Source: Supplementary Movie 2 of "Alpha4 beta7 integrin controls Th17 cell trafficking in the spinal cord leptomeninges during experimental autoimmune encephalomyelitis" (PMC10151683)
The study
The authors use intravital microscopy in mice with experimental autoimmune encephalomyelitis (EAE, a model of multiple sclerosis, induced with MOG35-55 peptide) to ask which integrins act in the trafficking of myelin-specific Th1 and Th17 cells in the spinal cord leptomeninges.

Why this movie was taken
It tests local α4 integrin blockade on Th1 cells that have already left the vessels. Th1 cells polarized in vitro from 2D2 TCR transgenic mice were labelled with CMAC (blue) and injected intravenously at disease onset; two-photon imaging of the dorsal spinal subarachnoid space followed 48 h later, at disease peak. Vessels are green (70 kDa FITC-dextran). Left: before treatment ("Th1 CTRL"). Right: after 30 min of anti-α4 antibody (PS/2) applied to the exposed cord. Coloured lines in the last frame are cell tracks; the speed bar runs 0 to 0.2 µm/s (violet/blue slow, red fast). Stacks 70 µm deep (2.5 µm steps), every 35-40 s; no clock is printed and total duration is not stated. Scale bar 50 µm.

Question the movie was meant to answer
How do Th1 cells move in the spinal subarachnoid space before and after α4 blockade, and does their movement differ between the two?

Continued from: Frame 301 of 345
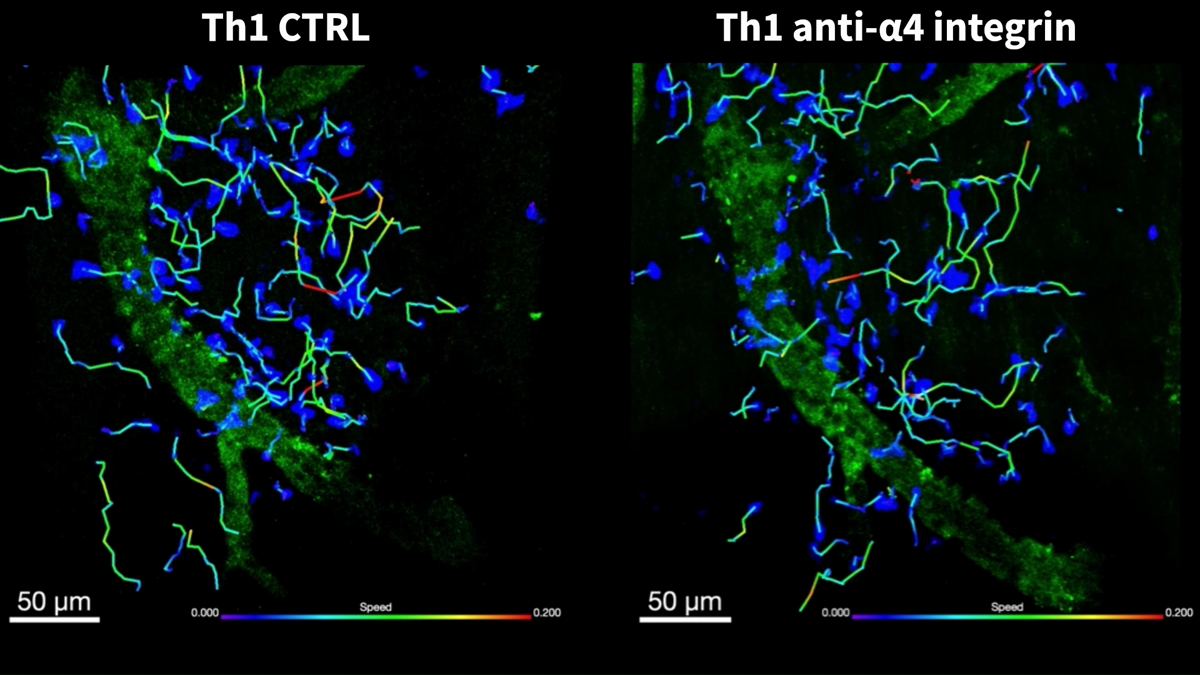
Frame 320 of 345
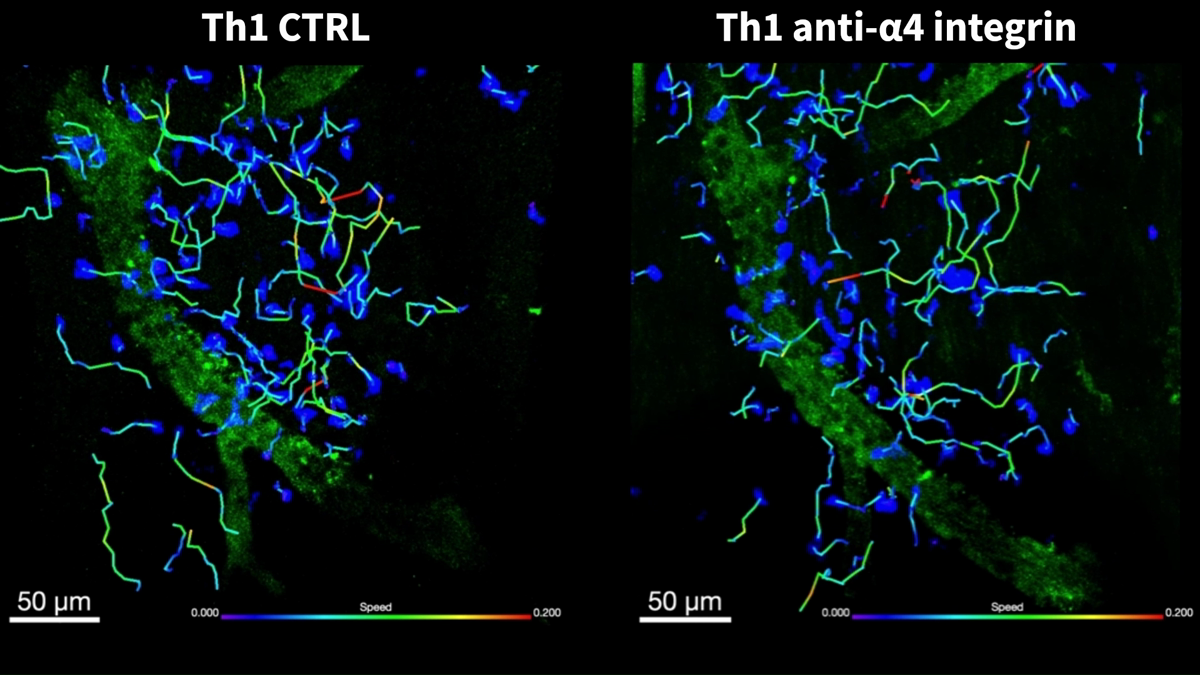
Th1 cells in both conditions take about one more step, and most reshape nearly in place. Before treatment, a cell at the outer edge of the group curls back until its path almost closes into a loop, which fits local searching by repeated repolarisation. An isolated cell below the venule adds a short step, and the remnant of the clump stays over the venule.

After PS/2, a track away from the venule gains a near-maximal segment of less than 10 µm, with no clear cell body at its end. The cell may have moved mainly in depth, which this projection foreshortens, or the tracking may have switched. Nearby cells mostly change outline, so fast and slow behaviour still coexist and no consistent group difference is visible.

Control's dextran-bright body stays put over this step, unlike the one that crossed the field earlier, so here it gives no evidence of a crawling phagocyte. The treated vessel's lower branch dims again near the venule.

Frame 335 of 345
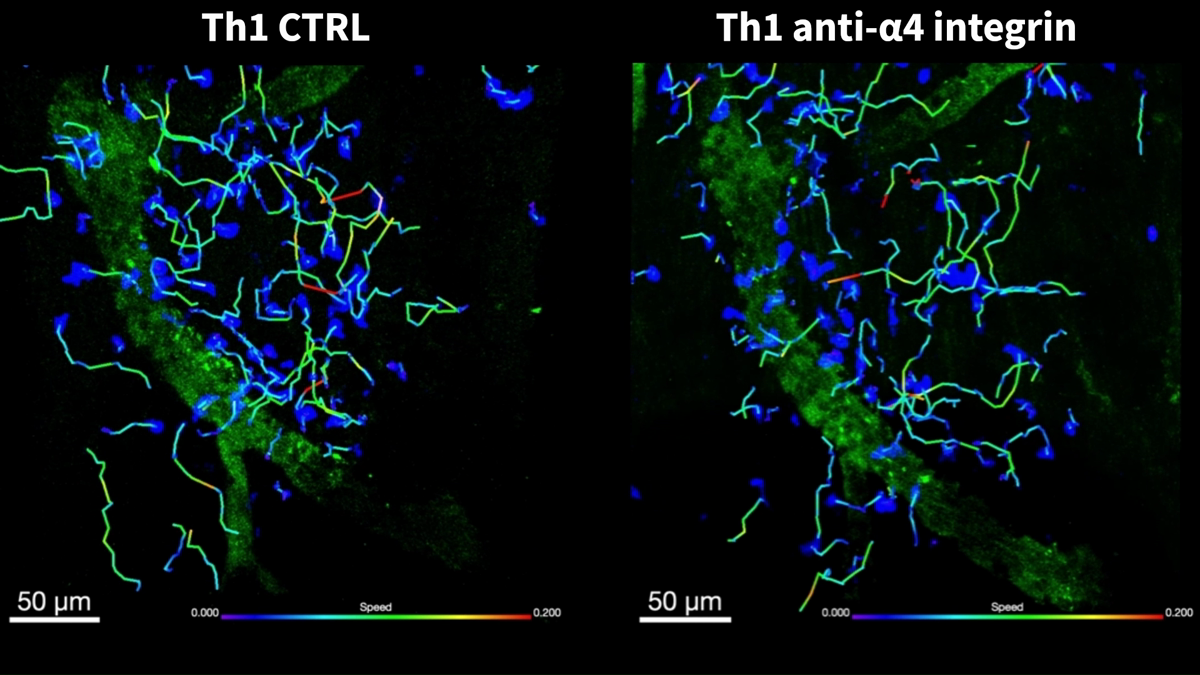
Th1 cells in both conditions take about one more step, mostly by remodelling their outlines. Before treatment, a cell beside the venule stretches away from the wall along its track, and the cell that left the clump spreads into a lobed shape beyond the opposite wall. Only a few cells now remain where the clump lay over the vessel, so local retention there was partial and reversible. Two neighbours far from the venule form a curved, joined outline, by contact or by overlap in depth.

After PS/2, a track at the upper edge gains a fairly quick segment and a cell below the broad group stretches onward, while that group and most neighbours hold their places. With tracks nearly complete, α4-targeted cells have still crawled, turned and paused much as control cells did: drawn segments average about 5.8 µm in treated and 5.9 µm in control. Other integrins or confinement probably provide traction, although the frames cannot confirm how fully PS/2 blocked α4. A modest change in speed or persistence would need three-dimensional tracks.

Control's dextran-bright body shrinks to a small spot, again without showing what it is.

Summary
Myelin-specific Th1 cells that have left the vessels crawl through the subarachnoid space by repeatedly rebuilding a polarised front, pausing and turning. Already outside the dextran-filled venule at frame 1, the cells concentrate along its inner curve. The clip holds 23 time points, each shown for about 15 video frames. Segment lengths and speed colours suggest roughly 1.5 min between them, but no clock is printed, so times are video frames.

By frames 51-80, cells in both conditions had made directed steps, while others reshaped almost in place. From 110 to 215, control cells joined and separated, and one paused beside a dextran-bright spot before leaving. The control clump over the venule loosened from 186; from 245 to 301 one member moved out past the vessel's far edge, and by 335 only a few cells remained there. α4-targeted cells likewise advanced, turned, paused and left neighbours. Both groups left winding tracks, mostly at low to intermediate speeds with rare fast segments, some possibly tracking switches. Blockade neither emptied the space nor stopped crawling. LFA-1 is one candidate for the remaining traction, since blocking it slowed Th1 cells in this space from 5.7 to 3.8 µm/min (PMC6813462). This movie tests neither LFA-1 nor confinement, nor confirms how fully PS/2 blocked α4.

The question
Th1 cells move by stop-and-go crawling before and after local α4 blockade, with mixed speeds, frequent turns and many nearly stationary cells. I found no consistent difference: drawn segments average 5.9 µm before and 5.8 µm after, drawn path per visible cell per step is about 1.2 and 1.1 µm, and fast segments occur in both. The same measures do show a drop in this study's Th17 movie after anti-α4 (segments 7.1 to 5.9 µm; path per cell about 1.5 to 1.1 µm), so a loss of that size should have been detectable here. The movie answers the question partly. Crawling clearly continues, so α4 is probably not essential for it. It cannot exclude a modest change in speed, persistence or arrest, because this is one paired field without an isotype control, the measurements are projected, and crowding and possible tracking switches blur them.

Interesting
1. Th1 cells in the control clump are held only temporarily: one leaves past the venule's far edge (245-301) while a few stay to 335. After PS/2, a broad group forms where tracks meet (290-335) as one cell leaves it. Antigen-presenting phagocytes could hold them. I am fairly sure of the departures but not the cause, and overlap in depth could mimic contact. Labelled phagocytes, a T cell activation reporter and MHC-II blockade would test this.

2. Two control cells below the venule, away from the crowd, leave fairly straight tracks (net distance about 0.83 of path length), while some crowded cells wind more (0.6 for the zigzag cell). Local matrix, contacts or chemokines may shape persistence. Confidence is low, with few cells and some straight paths elsewhere. Three-dimensional tracks compared with local density and collagen imaging would help.

3. Rounded dark patches interrupt the dextran in both vessels from frame 1, sharpest in the treated one, so PS/2 need not cause them. They may be slow or adherent unlabelled leukocytes; confidence is low to moderate. Intravascular anti-CD45 and faster imaging could distinguish these from red-cell aggregates or noise.

